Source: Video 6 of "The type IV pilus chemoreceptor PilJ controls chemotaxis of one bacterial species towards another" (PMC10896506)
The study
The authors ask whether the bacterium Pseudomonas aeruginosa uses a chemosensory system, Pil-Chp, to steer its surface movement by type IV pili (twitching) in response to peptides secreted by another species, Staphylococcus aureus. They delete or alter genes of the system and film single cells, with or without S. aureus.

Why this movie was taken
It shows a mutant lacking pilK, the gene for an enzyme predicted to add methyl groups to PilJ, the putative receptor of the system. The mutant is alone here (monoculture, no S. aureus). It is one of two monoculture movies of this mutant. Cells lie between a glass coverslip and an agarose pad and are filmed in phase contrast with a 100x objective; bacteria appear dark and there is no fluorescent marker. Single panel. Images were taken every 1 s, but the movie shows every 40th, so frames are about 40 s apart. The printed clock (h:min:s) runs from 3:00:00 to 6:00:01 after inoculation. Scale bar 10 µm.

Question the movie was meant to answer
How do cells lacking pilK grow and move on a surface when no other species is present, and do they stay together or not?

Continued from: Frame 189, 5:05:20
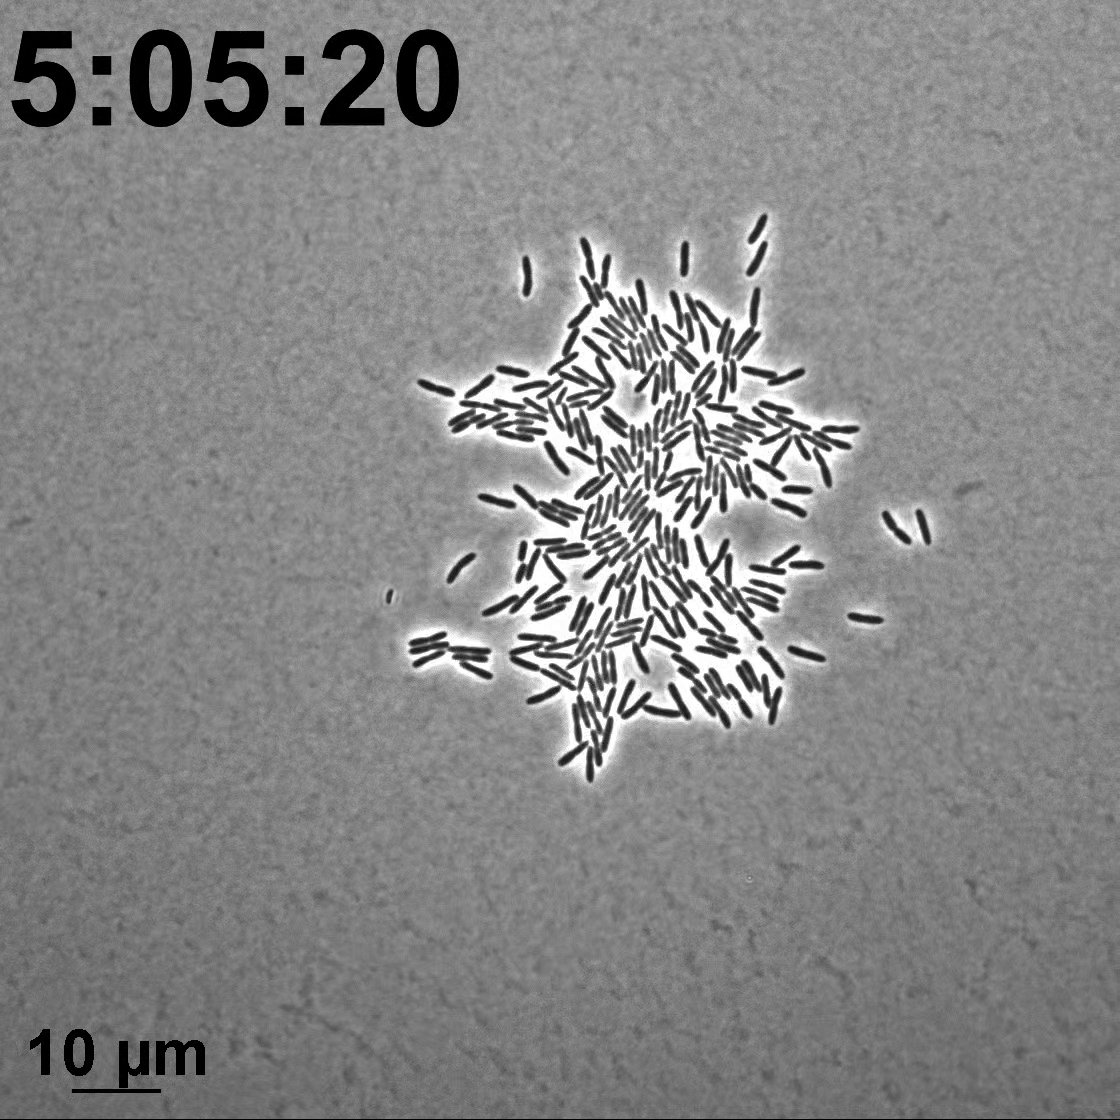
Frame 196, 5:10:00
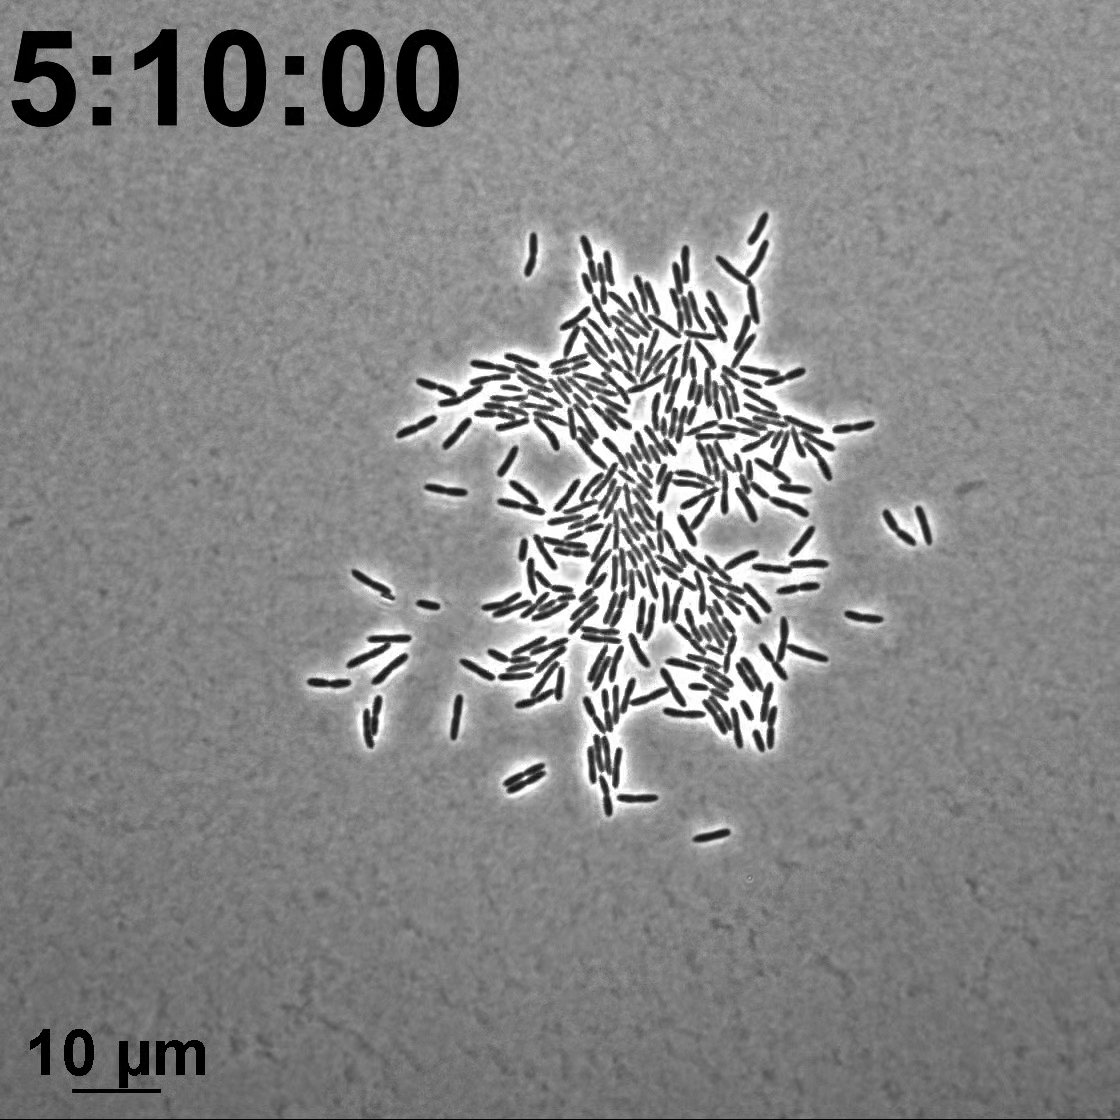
The mutant cells are now leaving faster than they return, and their rafts break into single movers. The detached raft is briefly linked to the colony by a chain of rods at 5:06, fans apart by 5:08, and by 5:10 is scattered as singles, a pair and a trio, its leading rod about 11 µm beyond the raft's front at 5:05:20. Whatever held these cells together, contact or pili, was weak enough for individual pulling to overcome.

A rod near the lower flank travels about 8 µm between 5:06:00 and 5:06:40, then hardly moves until 5:10. That speed, about 0.2 µm/s, suits pilus retraction and far exceeds growth. The abrupt stop suggests pulling switches off or is balanced.

Cohesion persists locally: a second rod joins a lone one beyond the lower end, and the pair above a shoulder is linked again. One traveller now touches the inert short object. With roughly 20 rods loose, about double before, my "turnover" reading no longer suffices: dispersal is under way.

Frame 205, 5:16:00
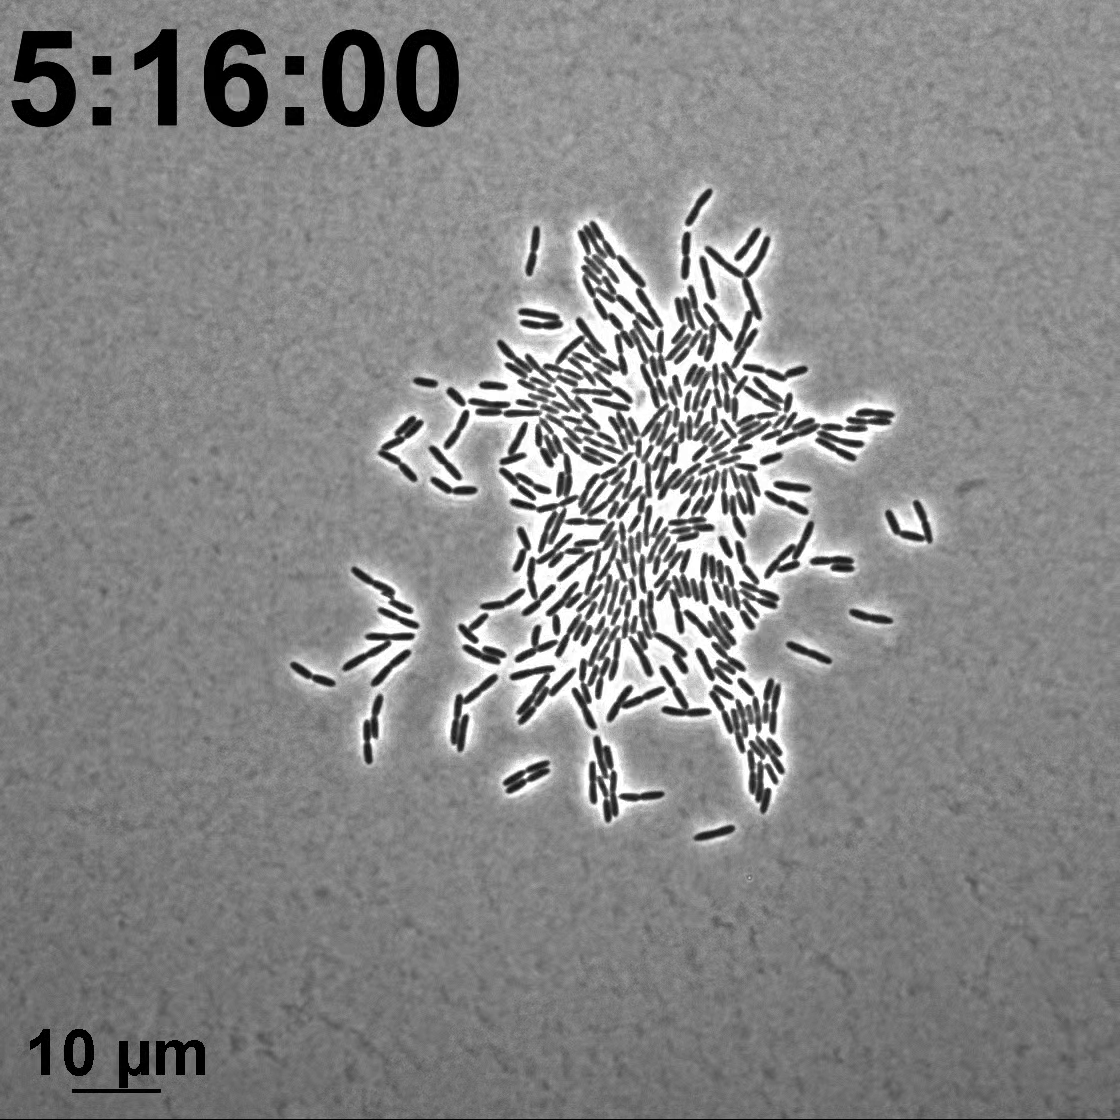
The mutant cells keep shedding from the colony, but those already outside mostly pause, so dispersal widens the fringe without extending its reach. The former raft's farthest rod gains only about 1.5 µm, partly by elongating, and the outlying pairs and lone rods stay put. Outside the group, a rod may pull with opposing poles or simply make few productive retractions.

Movement is liveliest where rods touch others. A multicellular arm at the lower end advances about 4 µm between 5:12:00 and 5:13:20, then slows. Elsewhere a two-rod file runs out about 6 µm, and a shoulder arm frays into singles and pairs by 5:14. Inside, packets reorient and gaps fill within a minute or two, faster than growth alone would explain.

Contact still captures cells: a rod approaches a stationary one off the lower flank and lies alongside it by 5:14:40, and others gather where the raft scattered. With perhaps 30 rods outside, "dispersal under way" holds, but as intermittent exits with local regrouping, not sustained outward travel.

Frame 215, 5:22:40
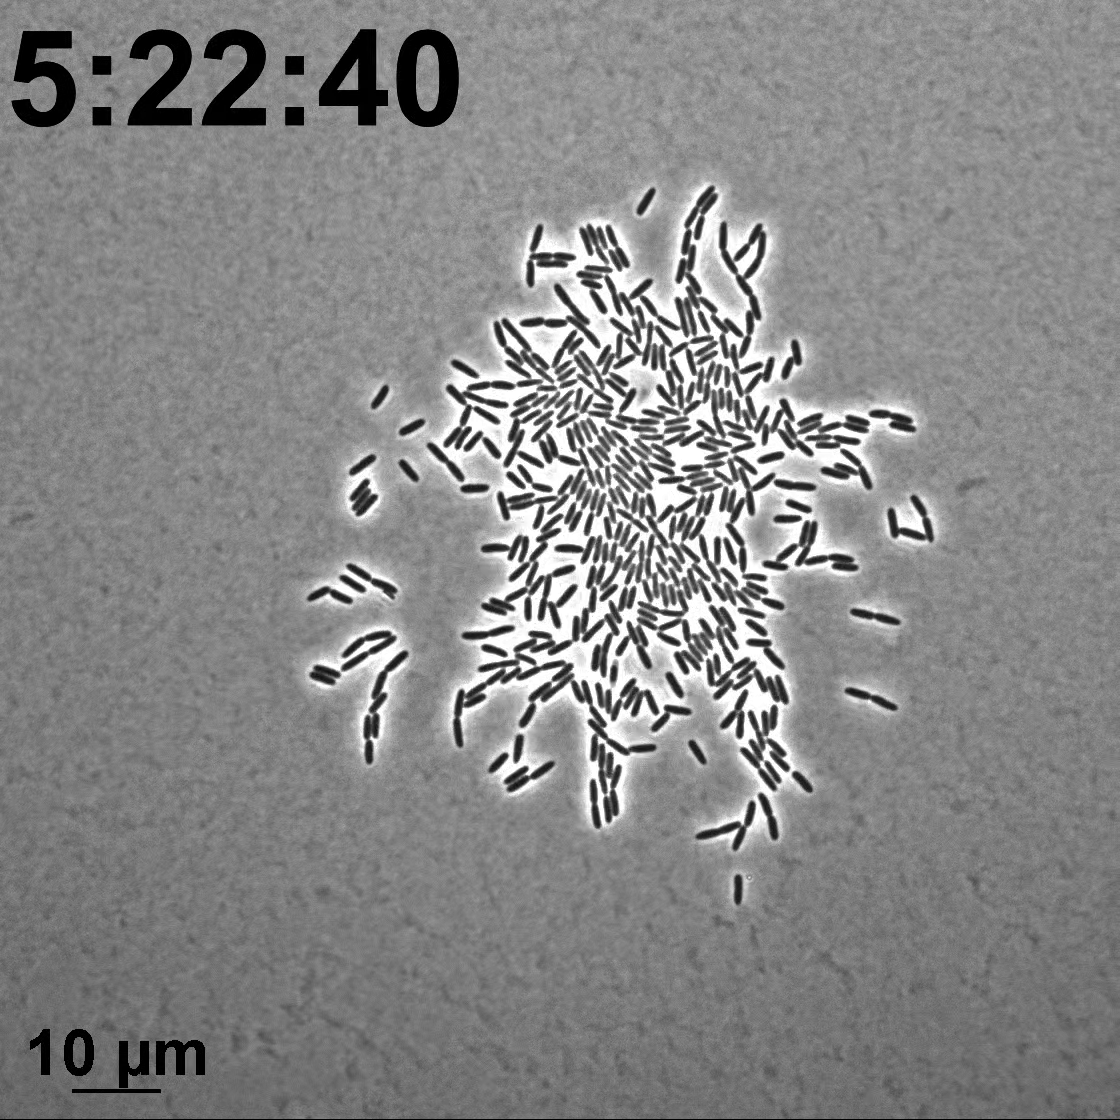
The mutant cells keep dispersing in brief dashes separated by long pauses, and the lone rods now extend the group's reach, contrary to my last note. Between 5:17:20 and 5:18:00 a rod appears at least 6 µm beyond the lower arm, so it moved at about 0.15 µm/s or more, a speed that suits pilus retraction and not growth. It then stays put for over four minutes. Another rod emerges past the upper arms by 5:19:20 and likewise halts.

Stopping is reversible: a rod off one flank barely moves at first, travels most of about 8 µm by 5:20:40, then rests again. Pauses therefore probably reflect intermittent pulling or brief adhesion, not lost motility.

Outliers also regroup. A V-shaped cluster scatters into singles and a packet of three, while a file of rods links a lower outlying group back toward the colony. The farthest rod of the old raft ends as two short rods side by side, probably daughters, so dispersed cells may seed new groups. Inside, packets keep reorienting within a minute or two.

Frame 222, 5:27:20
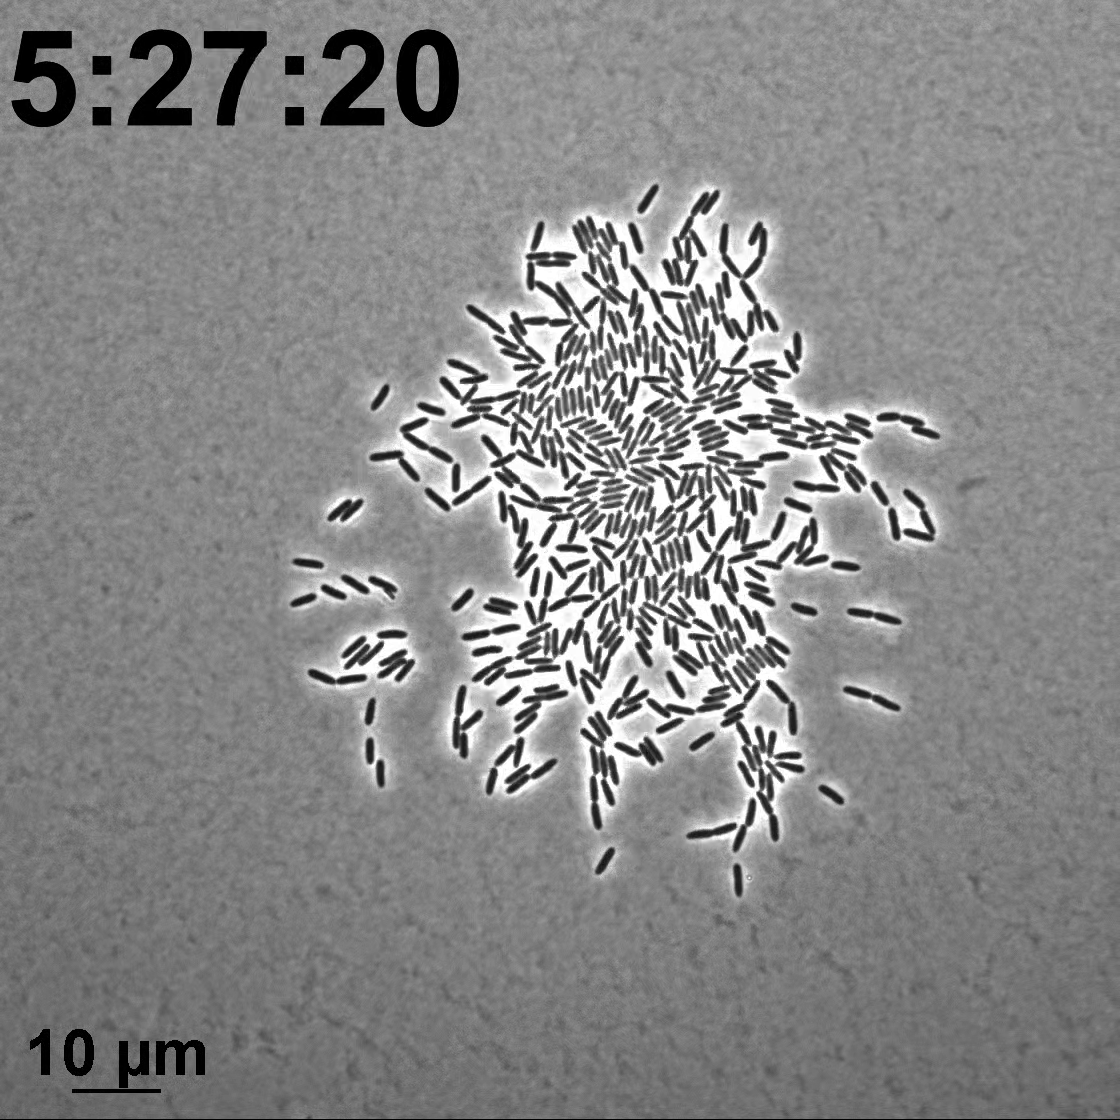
The mutant cells keep exchanging places between colony and fringe, and end-to-end contact is recapturing cells almost as often as new ones escape. A rod beside the lower flank arm steps off about 3–4 µm by 5:23:20, and another leaves the tip of the neighbouring arm by 5:25:20; both then hold still. A rod, apparently from an outlying packet of three, ends about 9 µm away after two successive steps between 5:23:20 and 5:24:40. It passes along a neighbouring cluster without staying in it, then stops beyond, matching the dash-and-pause pattern.

Meanwhile scattered rods on one flank link into a zigzag file reaching back to the colony, and a file on the opposite flank nearly rejoins an outlying trio. The upper single-file arm instead shortens, stranding its leading pair. Poles probably grip neighbours through pili or simple contact, giving links that form and break within minutes.

Inside, central rods switch from lengthwise to crosswise packing and a hole closes, too fast for growth alone. Reach barely increases, so dispersal remains local.

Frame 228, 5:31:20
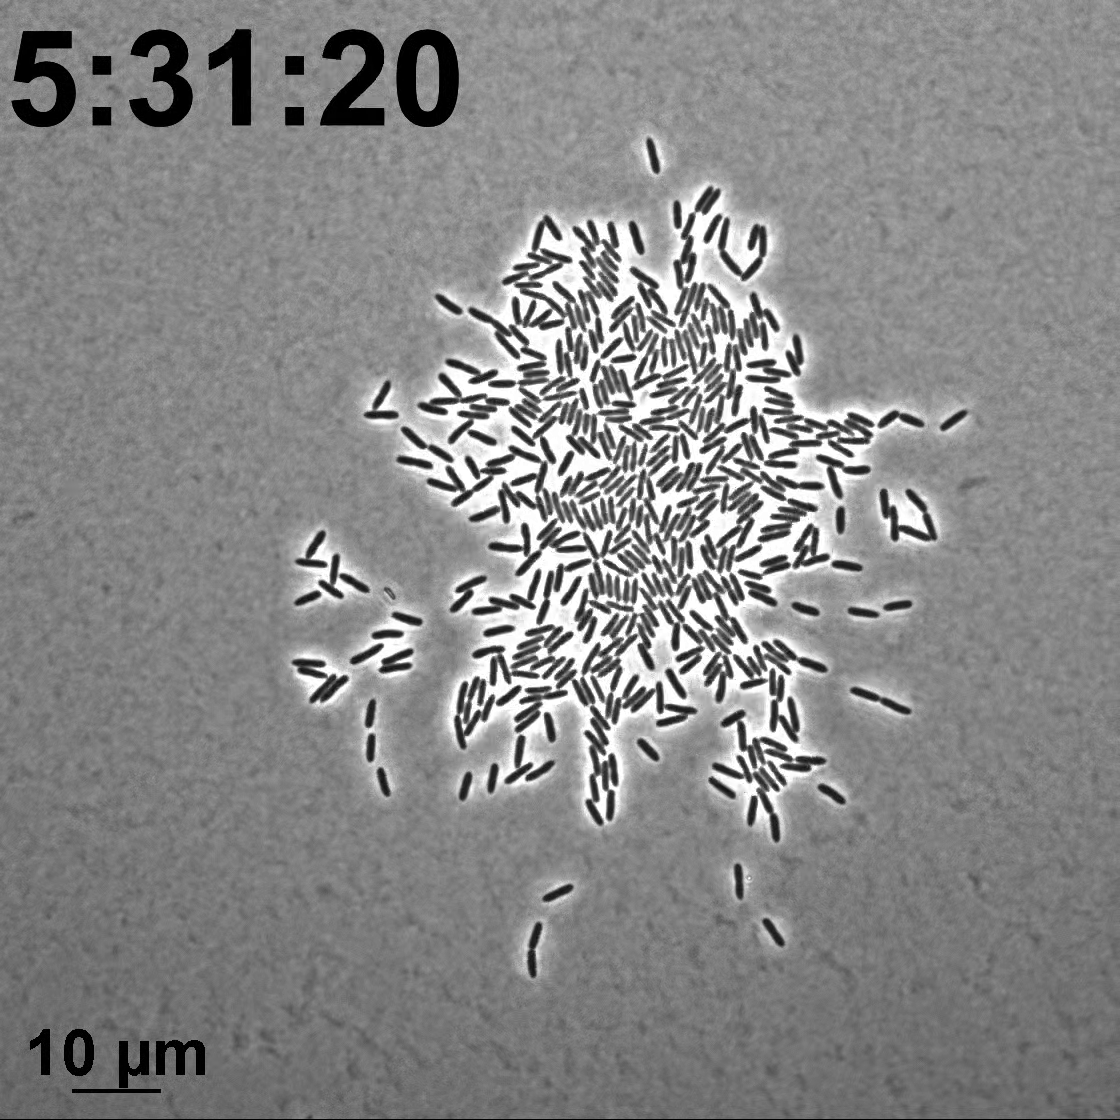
The mutant cells are extending their range again, by solitary dashes and by small groups moving together, so the "local" dispersal in my last note was a lull. Below the colony, two end-to-end rods (or one dividing cell) appear to leave the lower arm and meet a lone rod by 5:28:40. By 5:29:20 a small cluster, probably the same cells, lies about 7 µm farther out; it later loosens while still creeping outward. Another rod passes a stationary one nearby and halts about 6 µm beyond it. At the opposite end, a rod steps out roughly 3 µm around 5:30:20. With exits on opposite sides, there is still no sign of a shared direction.

Contact also captures cells: an outlying side-by-side pair moves about 3–4 µm within 40 s to join a neighbouring file. The zigzag file instead breaks, leaving two rods in a V while others draw closer to the colony. Such quick joining and breaking fits intermittent pilus pulling against weak adhesion.

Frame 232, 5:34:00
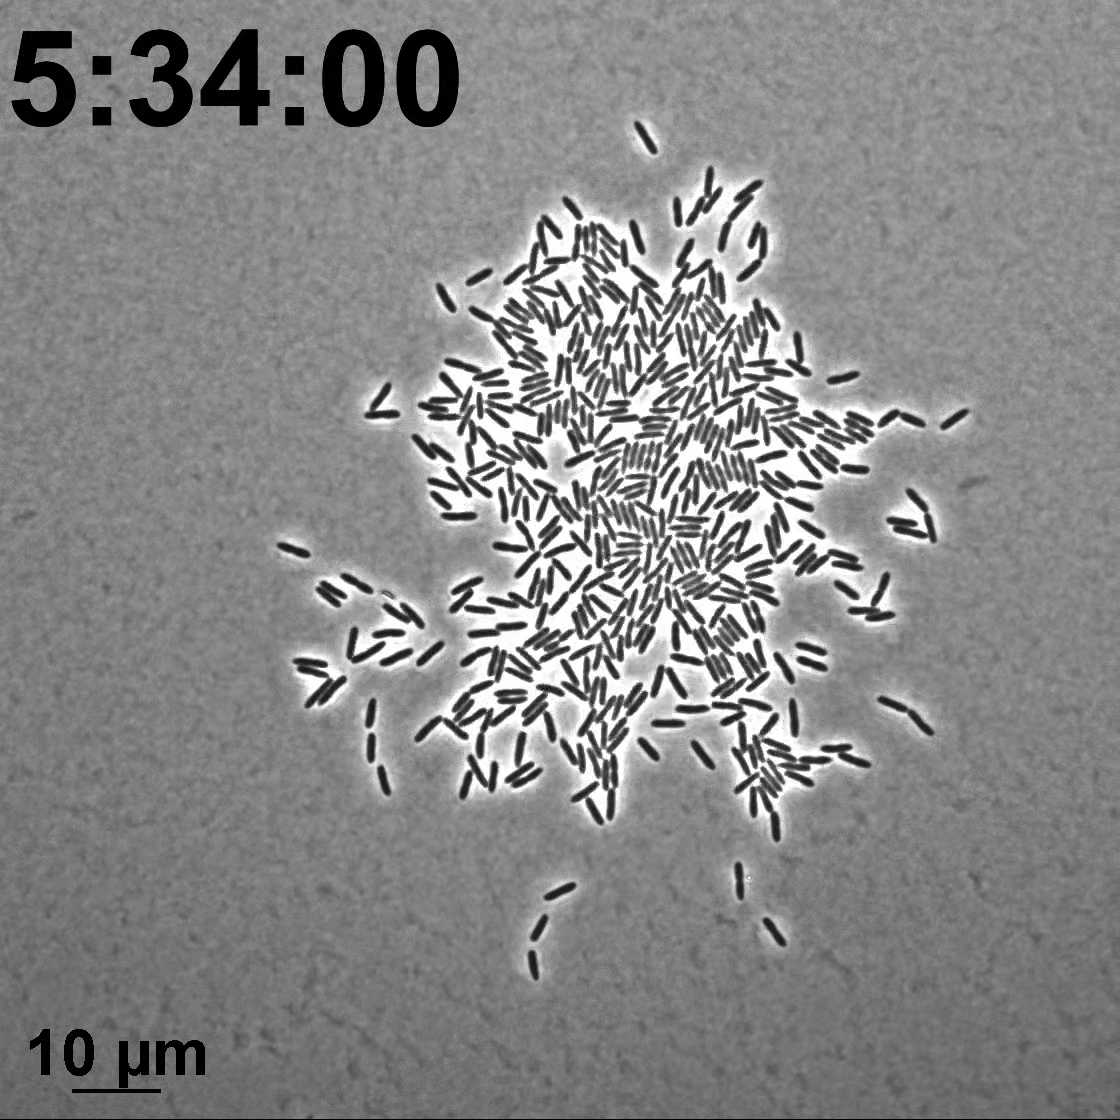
The mutant cells spend these minutes mostly on short steps and pivots at the fringe, which regroups more than it spreads. The farthest rod beyond the upper arms steps about 2 µm outward by 5:32:00, then holds still, while most rods below the colony barely travel. An end-to-end pair off one flank shifts about 3 µm outward without separating, mainly between 5:32:40 and 5:33:20, so linked cells can move as a unit.

Contacts keep turning over. A rod touching the upper flank at 5:33:20 lies about 2.5 µm away at 5:34, and the leading rod of a nearby file swings round in the same 40 s, as expected if one pole stays anchored while the other is pulled. Elsewhere, scattered rods gather into a trio, and others fill in behind a lone rod, linking it to a lower arm.

Inside, packets reorient and a gap opens near one flank, so cells probably pull on neighbours throughout the colony.

